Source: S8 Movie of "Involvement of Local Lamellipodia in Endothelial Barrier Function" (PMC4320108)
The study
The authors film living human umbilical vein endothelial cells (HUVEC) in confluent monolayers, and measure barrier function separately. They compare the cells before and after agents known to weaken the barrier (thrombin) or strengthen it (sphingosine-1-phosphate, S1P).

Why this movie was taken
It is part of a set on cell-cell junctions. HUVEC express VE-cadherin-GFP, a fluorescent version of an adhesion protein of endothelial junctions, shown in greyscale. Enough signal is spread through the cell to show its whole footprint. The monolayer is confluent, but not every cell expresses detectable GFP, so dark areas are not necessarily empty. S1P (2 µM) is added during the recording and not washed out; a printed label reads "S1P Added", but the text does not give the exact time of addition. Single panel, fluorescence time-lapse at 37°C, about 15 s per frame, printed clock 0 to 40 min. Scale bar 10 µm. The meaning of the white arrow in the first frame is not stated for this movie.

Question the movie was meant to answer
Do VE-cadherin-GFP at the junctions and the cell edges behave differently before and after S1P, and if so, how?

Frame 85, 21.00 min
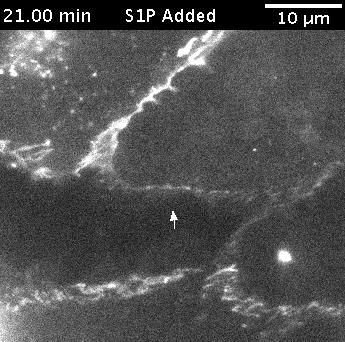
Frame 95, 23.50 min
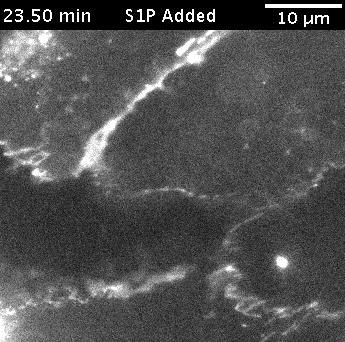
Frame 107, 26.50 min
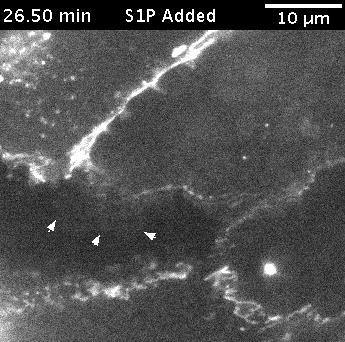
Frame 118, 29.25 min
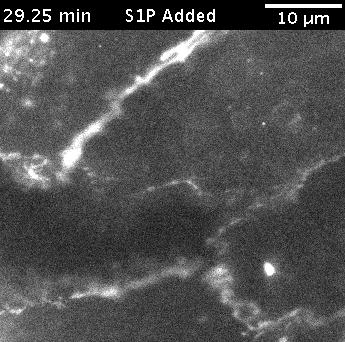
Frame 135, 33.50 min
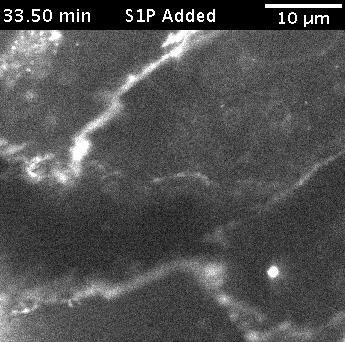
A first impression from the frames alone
Plaque size and the neighbouring upper veil change in opposite directions. Seen: the plaque narrows from a mesh to a dense knob between about 21 and 27.5 min, while the broad veil emerges beside it and reaches its greatest extent (about 25-29 min). When the veil fades and retreats (33-38 min), the knob opens into a ring and then a fan. Inference: the upper neighbour may shift membrane, actin or tension between two adjacent contacts, so overlap lost over one cell reappears over another. The notes describe both changes but do not link them. It is only one cycle, so coincidence is possible.

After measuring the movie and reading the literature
Junction patch narrows while neighbouring sheet spreads
At one of three measured corners in one S1P movie, a bright cell contact condensed while a thin sheet spread beside it and then reopened as the sheet withdrew, but the other two corners did the opposite, so a real link is not established.

The tests that a coupling claim needs mostly fail or cannot be run. Repetition across corners came out against it: of three corners measured in this movie, one shows opposite changes and two show contact and sheet growing together. The baseline and thrombin VE-cadherin movies do not show it either, though they offer only crude proxies. Separate cell colours, actin, tension and local Rac1 activation are not available.

What is seen at the one corner is real. After S1P the bright, broad contact between two upper cells condenses to a knob while a faint sheet spreads over the dark cell beside it; later the knob opens into a ring and a fan as the sheet fades. A threshold-free width gives 3.0 µm at 21 min, about 2.0-2.2 µm at 27-33 min and 3.2 µm at 39 min. Against the combined sheet signal rho is -0.85, and focus does not explain it (partial -0.87).

The timing is looser than "opposite directions" implies. Narrowing began before the sheet, partly with a refocusing step. The main sheet lost over a third of its signal between 27 and 33 min while the contact stayed narrow; only adding a second lobe to the left restores the match. Four of six consecutive windows of about 5 min are negative. The curves are smooth and hold one cycle, and a phase-randomised null gives p 0.05-0.19 for 21-40 min.

Motion gives a partial clue. Between 21 and 30 min the whole diagonal contact moved left by 23-28 px, more than any other landmark tracked. That first suggested a cell corner advancing along two borders and then retreating. Tracking contradicts the second half: from 30 to 40 min the knob came back 15 px while the rest of the diagonal kept moving left. Local mechanical linkage remains possible (about 40%), coincidence of two slow processes slightly more likely (about 45%). GFP around the contact shows no clear loss, with saturation as a caveat, so a transfer from one contact to the other is not supported.

The source paper reports S1P lamellipodia beyond the belt and belt widening; Fig 4C analyses the lower border only, up to 20 min. The nearest paper opened, PMC5738342, already describes VE-cadherin plaques that form under lamellipodia and cluster when these retract. Only the timing match at one corner is left as new, and it is a weak lead.

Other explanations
1. Coincidence of two slow processes (contact condensing over the whole S1P period; an independent lamellipodium). For: 2 of 3 corners opposite, narrowing began before the veil, 2 of 6 windows not negative, null p 0.05-0.19, diagonal does not return. Against: strong agreement during 31-40 min (-0.94 to -0.99). About 45%.
2. First reader's trade-off: membrane, actin or tension shifted from one contact to the other. For: rho -0.85 at this corner. Against: 1 of 3 corners; no clear loss of GFP around the contact; no membrane, actin or tension label. About 8%.
3. Focus, saturation or drift. For: width step with refocusing at 10-11 min, focus change near 27 min, 9% saturation, some leftward drift of landmarks. Against: partial on focus -0.87; knob, ring and fan are visible shapes. About 7% for the 21-40 min cycle; probable for part of the early narrowing.

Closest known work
Nearest: PMC5738342 (opened, passages). HUVEC VE-cadherin-EGFP: junction-associated intermittent lamellipodia (JAIL) overlap the neighbour, plaques form, then cluster as the lamellipodium retracts; large at cell poles, small at lateral junctions. Same: plaque and cluster cycle, border-specific behaviour. Differs: one contact's own cycle; no opposite change at two adjacent contacts in the passages read.
PMC7815704 (opened, passages): review; local control, contacts regulated independently at different sites, which favours coincidence.
PMC6119192 (opened, passages): oscillating junction-based lamellipodia in zebrafish; cells move over each other; different setting, single junctions.
PMC13137838 (opened, passages): reversible broad-to-linear VE-cadherin clustering under flow; condensed and JAIL-forming segments along the same junctions under ROCK inhibition; no time anti-correlation seen.
PMC8437435 (abstract opening only): asymmetric junctional protrusions.
Six searches found no report of the coupling. Left as new: only the timing match between two adjacent contacts, at one corner.

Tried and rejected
Plaque area at low thresholds filled the measuring disk with cell body; area at thresholds 135-150 gave -0.8 to -0.9 within each monotone phase but only about -0.3 over 21-40 min; replaced by threshold-free width. Patch centre was hand-placed and interpolated. Regional drift by phase correlation was inconsistent, so replaced by template tracking. That tracking contradicted my first account, a whole corner advancing and retreating, which I withdraw. Lower-corner control may be affected by brightening at lower left; right-corner border width is a coarse measure. Tests needed but not possible here: many S1P corners, separate colours per cell, actin and tension reporters, local Rac1 activation.

